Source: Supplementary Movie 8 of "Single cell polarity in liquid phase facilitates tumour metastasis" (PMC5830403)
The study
The authors examine how the membrane-cytoskeleton linker protein ezrin, actin and other polarity markers are distributed in single tumour cells that are detached from a substrate, and test whether this distribution matters for attachment, transmigration and metastasis.

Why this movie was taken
It is one of several recordings of adherent cells being detached. Human SkMel2 melanoma cells stably expressing ezrin-GFP were grown on chamber slides to 70-80% confluence. Versene/EDTA, which releases cells from the substrate, was added at the microscope and recording began immediately. The single greyscale panel is widefield fluorescence (20x objective); brighter means more ezrin-GFP signal. The description refers to one cell, but parts of neighbouring cells are also in view. There are 100 frames, one every 30 s, with a printed clock (mm:ss) from 00:00 to 49:30. Scale bar 10 µm.

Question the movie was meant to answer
Where is ezrin in the cell before and during detachment, and does its distribution change over time?

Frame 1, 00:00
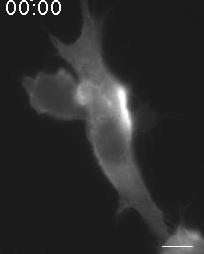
Ezrin is already polarised in this melanoma cell while it is still attached: the protein is concentrated in one cortical stretch, roughly 13–14 µm long, along a single flank beside and just beyond the nucleus, which shows as a dim oval because ezrin-GFP is mostly excluded from it. The opposite flank carries only a thin, slightly beaded rim, and the rest of the cell a diffuse cytoplasmic pool. A very faint, flat fan, about 10 µm wide and reaching about 6 µm outward, lies just beyond the ezrin-rich flank. It could be a thin lamella of this cell or a dim third cell, so the pole may face a protrusion or a contact rather than free medium.

From other work, ezrin cycles between a folded cytosolic form and an open form that, after PIP2 binding and threonine phosphorylation, ties membrane proteins to cortical actin (PMC5400502). The patch is therefore probably enriched in membrane-bound ezrin, although GFP does not report phosphorylation, and in widefield a ruffle or a fold of membrane seen edge-on would also look brighter.

The cell is spread and under tension, drawn out between tapering processes with concave edges between them, as expected when integrins hold its ends to the substrate. It touches or overlaps a dimmer neighbour at its side, where a small rounded ezrin-rich structure sits, and reaches another cell at its far end.

EDTA chelates the divalent cations that integrins and cadherins need. As adhesion fails and the cell retracts, the test is whether the ezrin patch disperses, persists or moves.

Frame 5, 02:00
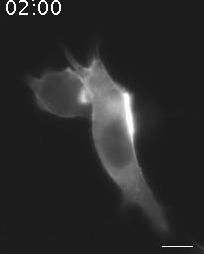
The cell is losing its grip unevenly: the forked end recoils by roughly 18 µm or more (its long prong reaches the edge of the field at 00:00), fastest in the last 30 s, while the opposite tail has barely shortened, though it is blurring, perhaps as it lifts. Cortical actomyosin tension probably pulls the end in once chelation weakens its integrins. The thin strands left beyond it look like retraction fibres, still fixed at their tips. The cell at the far end pulls away within the first 30 s and is almost out of view by 02:00.

The ezrin patch does not disperse. It stays on the same flank beside the nucleus, at a similar length, and becomes narrower, sharper and brighter. The total signal of the cells in view does not rise (it falls by about 6%), so the brighter cytoplasm reflects thickening of the shortening cell rather than more ezrin-GFP; improving focus or local concentration of ezrin could explain the patch. The faint fan beyond this flank keeps its place and brightness while the patch begins to slide past it, so it is not being drawn into the patch.

The ezrin-rich structure at the side contact resolves into a hollow ring by 01:30, then shrinks to a compact, irregular spot, perhaps a collapsing membrane fold or bleb.

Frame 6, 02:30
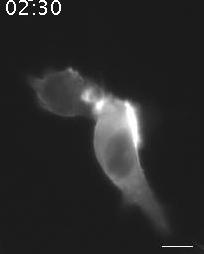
The forked end gives way completely, recoiling a further 12 µm or so in 30 s, more than half as much as in the whole first two minutes. The tail tip hardly moves, so the cell is contracting towards its remaining anchor, probably because cortical tension has outlasted the last adhesions at the fork. The thin strands beyond that end are no longer visible. The cytoplasm brightens as the body shortens, consistent with thickening.

The ezrin patch and nucleus shift together by about 3 µm towards the tail, so the patch is carried with the cell body. It remains about 14 µm long, slightly broader, and now reaches the blunt end because the process beyond it has been drawn in.

The neighbour stays spread, but a bridge still links the two cells. A ring-like profile and a second ezrin-rich spot appear there, perhaps a bleb and membrane bunched up from the collapsed fork; whether this is newly recruited ezrin or folded membrane cannot be told.

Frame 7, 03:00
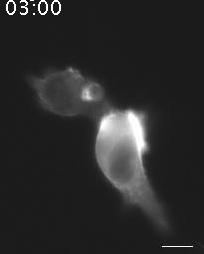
The recoil is slowing: the blunt end retreats only about 4 µm in these 30 s, against 12 µm in the previous interval, while the tail tip still holds. Most of the stored tension at the lost end has probably been released, leaving the cell pulled up towards its one remaining anchor.

Ezrin stays polarised through this. The original patch moves with the cell body and nucleus, keeping roughly the same length but becoming broader, with a small protrusion at its nuclear end, perhaps bunched membrane.

The retreat also separates the two contact spots. One travels with this cell and spreads into a shorter ezrin-rich stretch on the opposite shoulder, so ezrin now marks both corners of the blunt end. Gathered cortex from the collapsed fork could explain this without new recruitment, as could thickening, since the cytoplasm there brightens too. The other spot and its ring, now a clear bleb-like profile about 4–5 µm wide, stay beside the neighbour, to which a dim bridge still connects.

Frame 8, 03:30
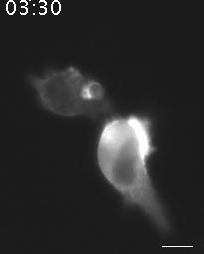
The cell is still drawing up towards its anchored tail, but more slowly. The blunt end retreats about 2 µm, roughly half the previous step, while the tail tip holds. The nucleus moves a similar distance tailwards, so the body shifts as a unit. With most of the elastic recoil spent, cortical contraction and slow loosening of the remaining adhesions probably set the pace.

The main ezrin patch travels with the body at about the same length, but its flank changes from nearly straight to outwardly bowed, as expected when cortex is no longer stretched between anchors. The small protrusion near its nuclear end is now a short, pointed projection, perhaps a microvillus-like fold or retraction fibre remnant.

The opposite shoulder's ezrin becomes a rounder, more diffuse focus just inside the outline, perhaps folded cortex on the upper or lower surface. The main patch still dominates. The link to the neighbour fades to a barely visible trace, while the neighbour's bleb-like ring keeps its size.

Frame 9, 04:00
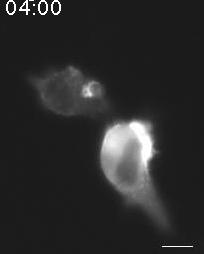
The cell has almost finished its fast recoil and is now rounding against its remaining anchor. The blunt end retreats only about 1–1.5 µm and the tail tip holds, while the body and nucleus shift about 1 µm toward the ezrin-rich flank. Both flanks move the same way, so this is mostly a swing of the body over the tail, probably as residual tension rebalances.

Ezrin becomes more clearly one-sided. The main patch keeps its length but broadens and bows further outward, ending abruptly where the flank narrows into the tail; its small projection persists. The opposite shoulder's focus fades into a diffuse glow, favouring transient folded cortex over a stable second ezrin pole, though defocus could contribute. A dim zone now extends more clearly from the nucleus alongside the patch, perhaps part of the nucleus or another ezrin-poor region.

The link to the neighbour is no longer visible. The neighbour's bleb-like ring shrinks slightly and dims, perhaps beginning to retract, while the adjacent spot resolves into a smaller ring.

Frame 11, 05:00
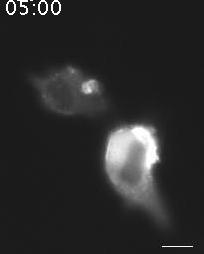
The cell keeps sliding and rounding onto its anchored tail, but slowly: the blunt end, both flanks and the nucleus each move about 1.5–2 µm tailward and toward the ezrin-rich side over the whole minute. The body hardly changes width, while the tail shortens slightly and fades at its tip. Residual cortical tension is probably drawing the body along as the last adhesions yield, though the fading could also mean the tail is lifting out of focus.

Ezrin stays on the same flank. The patch keeps roughly its 14 µm length but thickens, especially at the blunt end, while its pointed projection shortens into a blunt corner of a more ragged edge. Slackened membrane folding into the patch fits this, as does further ezrin recruitment; its near-saturated signal cannot separate them. The opposite flank keeps only a thin rim.

The neighbour's bleb-like ring shrinks steadily into a compact, ezrin-rich cluster, supporting retraction. In other cells, ezrin and then actin and myosin assemble beneath bleb membrane before it retracts.

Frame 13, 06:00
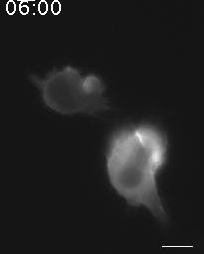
The cell changes little up to 05:30. The sudden shift by 06:00 is not a biological event: the total signal of this cell and of its neighbour falls by just over a quarter, together with the background, which points to lower illumination or exposure, while sharper tail and fibre detail shows a refocus toward the substrate. The dimming therefore cannot be read as ezrin loss.

At this level ezrin is still polarised, but the formerly saturated patch shows structure: a thin, sharp streak near its inner edge at the blunt end, and a broader focus on the same flank, within a diffuse glow. The streak is probably a membrane fold seen edge-on. The glow, reaching 2–3 µm past the old outline, may come from rounded cortex above, though real bulging is possible.

The tail sharpens with its tip almost unmoved, so its earlier fading was probably defocus rather than lifting, and it still appears anchored. The neighbour also shows fine fibres, probably retraction fibres, some pointing toward this cell; the link may have been missed rather than lost. Its ezrin cluster now looks like a smooth bleb-like profile, but the focus change prevents reading this as re-expansion.

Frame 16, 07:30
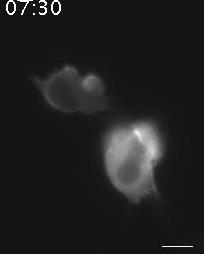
The last anchor gives way: the tail shortens by only about 1–2 µm up to 07:00, then collapses by roughly 6 µm in the next 30 s, leaving fine, faint strands along its old path. These are probably retraction fibres, so some tip attachments may persist. The body and nucleus shift about 2 µm away from the tail in the same step while the neighbour's bleb-like profile stays in place. This supports real recoil and the earlier inference that the tail was anchored under tension.

Ezrin remains one-sided through this release. The streak at the blunt end persists, but the flank focus, bright until 07:00, becomes diffuse as the tail lets go. A small dark pit at its tailward edge becomes a notch, probably a fold or gap in the slackening cortex. Rounding out of focus could explain the dimming as well as ezrin leaving the membrane.

In the neighbour, a small bump beside the main bleb-like profile rounds out, possibly a second bleb.

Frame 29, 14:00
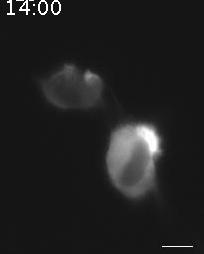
With its anchors mostly gone, the cell finishes rounding while ezrin gathers into a strongly one-sided cap. The ragged tail stump smooths into a curved end and the body becomes a compact oval, slowly compared with the earlier recoil, as expected when cortical tension reshapes a cell with few adhesions left. A faint strand at the old tail suggests it is still tethered.

The flank focus recovers by 08:30, so its dimming at 07:30 was probably defocus, not ezrin loss. It then brightens and by 14:00 merges with the streak into a cap about 10–11 µm long, shorter than the original patch. Because the cytoplasm and neighbour do not brighten, exposure alone cannot explain this; cortical compaction or ezrin recruitment could, as could the rounded cortex entering focus. The dim zone now joins the nucleus as one elongated shape against the cap, favouring nucleus.

The neighbour rounds too, and its bleb-like profile shrinks to a small ezrin-rich cap. From about 10:30 a thin strand appears between the cells, supporting a missed link.

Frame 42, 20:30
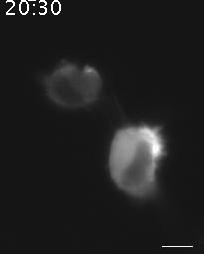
The cell has reached a slow, nearly steady shape, and its ezrin cap persists with few adhesions left. Over 6.5 min the body stays about 23 µm long and shifts only about 1 µm toward the cap, so little stored tension seems to remain. The cap keeps its flank beside the nucleus and its 11–12 µm length, which argues that polarity does not need the stretched, adherent shape.

The cap's surface does change. By 15:00 it has lost its uniform saturation and shows an inner streak again, and by 20:30 its outer edge carries fine spikes up to 2–3 µm long. These are probably microvilli or folds of excess membrane, structures where ezrin links membrane to actin in other cells. Focus could explain both the dimming and the sharper spikes, so net ezrin loss cannot be inferred.

The neighbour rounds further, narrowing by about 2 µm; it also shows short rim projections and keeps its small ezrin-rich cap. The thin strand between the cells is intermittently visible, so a tether probably persists.

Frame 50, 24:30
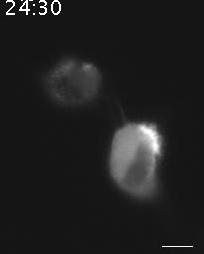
Ezrin stays polarised in the rounded cell, and over these 4 min its cap becomes more even and compact. The nucleus and oval body hardly move, and the cap keeps its flank and its length of about 10–11 µm. Ezrin signal, strongest at the cap's nuclear end at 20:30, gradually spreads into a continuous bright band, while the ragged outer edge draws in by about 1 µm and its longest corner spike shortens. Surface projections are probably shortening or packing together as the cortex remodels locally, though tilting or a small focus change could do the same.

The neighbour's outline softens and fine ezrin-rich dots appear across its side from about 22:00. These are probably short microvilli or folds viewed end-on as its rounded surface enters the focal plane, rather than newly formed structures. Its small ezrin cap persists but looks dimmer.

The strand stays attached to the main cell and becomes sharper near its base, so a tether probably still restrains it.

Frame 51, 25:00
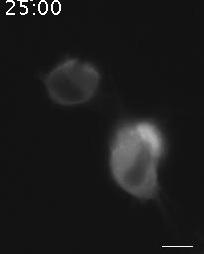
Ezrin remains on the same flank, and the cell itself probably changes little in these 30 s. The total signal of this cell and of its neighbour each falls by about 18% while different structures sharpen, so a refocus toward the substrate together with lower illumination or exposure explains the change better than sudden ezrin loss. At this level the cap is a smooth band still about 10–11 µm long, beside an almost unmoved nucleus. Its spikes are no longer resolved, which does not show that they retracted.

The new plane shows that the cell is still tethered: a fine strand runs from the old tail corner, and the flank between it and the cap is slightly concave, suggesting residual tension. This is probably a retraction fibre missed at the higher focus. The strand toward the neighbour nearly vanishes instead, so it may be suspended higher up.

The neighbour's dots give way to a thin ezrin-marked rim with short projections, supporting surface microvilli or folds. Its small cap is now only a faint rim thickening.

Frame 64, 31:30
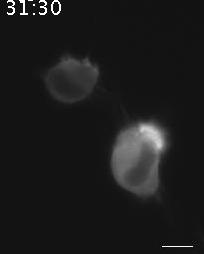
Ezrin becomes more concentrated within its existing pole as the cell relaxes. Over these 6.5 min the cap's peak signal rises from about 1.8 to just over 2 times that of the cytoplasm, while its length, about 10–11 µm, and its tailward limit hardly change; the blurred glow around it sharpens into a crescent beside an almost unmoved nucleus. The cell's total signal and its cytoplasm stay nearly constant and the neighbour does not brighten, so exposure does not explain this. Local ezrin retention with cortical compaction is plausible, although the cap's rounded cortex coming into focus could explain much of the gain.

The tail tether is probably slackening: its strand, still clear until about 28:00, fades as the tail corner blunts and draws in by about 1 µm, and the concave flank moves outward by just over 0.5 µm. The strand toward the neighbour reappears, supporting the view that it was missed at 25:00 rather than broken.

The neighbour's short projections gradually become clearer and more spiky on one side, while its opposite rim stays smooth. They are probably microvilli or retraction-fibre remnants; focus drift may exaggerate their growth.

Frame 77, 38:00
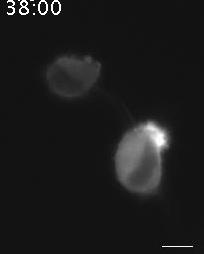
Ezrin stays locked to its pole while the rest of the cell finishes rounding. The last tail corner smooths away and its tether fades almost completely, leaving an egg-shaped body just under 1 µm narrower. The body shifts about 1 µm toward the cap, as expected once the old anchor stops pulling, although the strand could have left focus.

The cap does not spread into the relaxed cortex. It shortens by about 1 µm, to 9–10 µm, and its outer edge moves outward by just under 1 µm, no further than the body itself, so it shows a sharper shoulder at the thin-rimmed flank rather than clear bulging. It is brightest at its tailward end. From about 35:00 its outer edge becomes ragged again, probably with microvilli or membrane folds packed into an ezrin-rich domain. The cytoplasm hardly brightens, so local compaction or recruitment is plausible; tilting or refocusing could also contribute. The nucleus tapers toward the cap.

The strand to the neighbour is now nearly continuous and gently curved, supporting a persistent but probably slack tether. Some of the neighbour's spikes give way to rounded knobs, perhaps small blebs or bunched microvilli.

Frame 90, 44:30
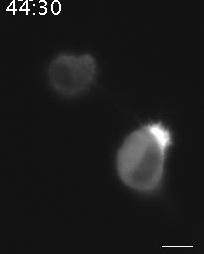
Ezrin consolidates further at its pole in a cell that is otherwise almost static. Over these 6.5 min the body keeps its length of about 24 µm and drifts just under 1 µm toward the cap. The cap, patchy until about 41:00, fills into a continuous, near-saturated wedge by about 43:00. It is now about 9 µm long, with a sharp inner border beside the nucleus and a finely spiked outer edge, while the cytoplasm does not brighten. Ezrin-rich microvilli or folds are probably packing together, though further recruitment, tilting or refocusing could also fill the gaps. The overhanging tailward shoulder smooths into the thin-rimmed flank, but ezrin does not spread along it.

The neighbour narrows by about 1.5 µm as its corner draws in, leaving a rounded lobe beside a shallow dent. Its knobs fade as its outline blurs, so they may have left focus rather than been resorbed. The strand between the cells looks straighter, so the tether I called slack is probably being drawn tighter. A faint wisp beyond the old tail suggests that a remnant tether also persists there.

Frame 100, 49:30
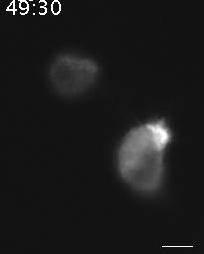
Ezrin ends the movie as it began, polarised to one flank, but the cap is now a compact, knob-like pole. Over these 5 min the body hardly moves. The cap stays about 8–9 µm long, its tapered tailward end draws into a blunt edge, and the flank below straightens, leaving a shallow notch. From about 45:30 the cap's near-saturated fill becomes patchy, and by about 47:30 a small tuft projects from its outer edge, probably microvilli or folds rearranging within the ezrin-rich domain. The nucleus's taper toward the cap becomes shorter and less distinct, so the cell may be tilting. Focus drift probably contributes, since the neighbour also blurs and its surface looks grainier; net ezrin loss cannot be inferred.

The neighbour's dent fills as its lobe becomes a blunt corner. Fine strands still leave the main cell near the cap, so it is rounded but probably not fully free.

Across the recording, the patch shortens from about 13–14 µm without dispersing, so the pole predates detachment and survives loss of spreading. Whether it is actively maintained or simply retained cannot be told here.

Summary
Ezrin links membrane to cortical actin. In this melanoma cell it is already concentrated along one flank beside the nucleus at 00:00, while the cell is stretched between adhesions. As EDTA removes the divalent cations that integrins need, the forked end recoils, fastest between 01:30 and 02:30, probably driven by cortical tension. The tail holds, so the body draws towards it until the tail collapses by about 6 µm between 07:00 and 07:30. The cell then rounds slowly into an oval by 14:00, with its last tail corner smoothed by 38:00. Fine tethers remain visible intermittently.

The ezrin patch travels with the body and nucleus instead of dispersing. It shortens from about 13–14 µm to 10–11 µm by 14:00 and to a spiky, knob-like cap of 8–9 µm by 49:30. Compaction of existing ezrin-rich cortex, recruitment, or both could produce this. The abrupt dimming by 06:00 and at 25:00 is shared by both cells (just over a quarter, then about 18%), so it reflects lower illumination or exposure together with refocusing, not ezrin loss.

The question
The movie answers this partly: clearly for ezrin's location, less so for its redistribution. At 00:00 ezrin occupies one flank of the spread cell, with a thin rim opposite and a diffuse cytoplasmic pool. During recoil (03:30), after tail release (07:30) and in the rounded cell (25:00, 49:30), it stays on that flank. A second focus on the opposite shoulder, at 03:00–03:30, is transient. The distribution therefore changes mainly by becoming more compact. The total signal of the cells in view varies by only about 6% up to 05:30, so the early brightening reflects thickening and redistribution rather than more ezrin-GFP; saturation, widefield overlap and focus shifts still prevent measuring how much ezrin joins or leaves the cap. Recording starts with EDTA addition and the cell never visibly floats free. Timing also differs between cells: in Supplementary Movie 5 no dominant pole is seen before about 09:00, after rounding, and in Movie 7 ezrin marks both process tips and gathers where they retract.

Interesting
First, the end nearer the ezrin patch released about 5 min before the tail. Adhesions may be weaker near the pole, or the fork may simply have carried more tension. In Movies 5 and 7 the pole also lies at a retracted end, at the base of thin tethers, but it gathers during or after retraction there, so retraction may instead place or reinforce it. Confidence is low from three cells; imaging paxillin with ezrin in many cells, plus traction-force measurements, would test it.

Second, the cap shrank while its edge repeatedly became spiky (20:30, 38:00–49:30). It may store surplus membrane in microvilli as the cell rounds. Confidence is moderate for surface projections and low for storage; scanning electron microscopy, or confocal imaging of a membrane dye beside ezrin-GFP, would show whether ezrin rises more than membrane does.

Third, the neighbour's bleb-like ring at the former contact (03:30) shrank into an ezrin-rich cluster by 05:00, and a small cap lay there by 14:00, later fading. Contact rupture may seed a temporary pole. Confidence is low, since refocusing intervened; detaching isolated and touching cells under 3D imaging, with or without bleb inhibition by blebbistatin, would test it.

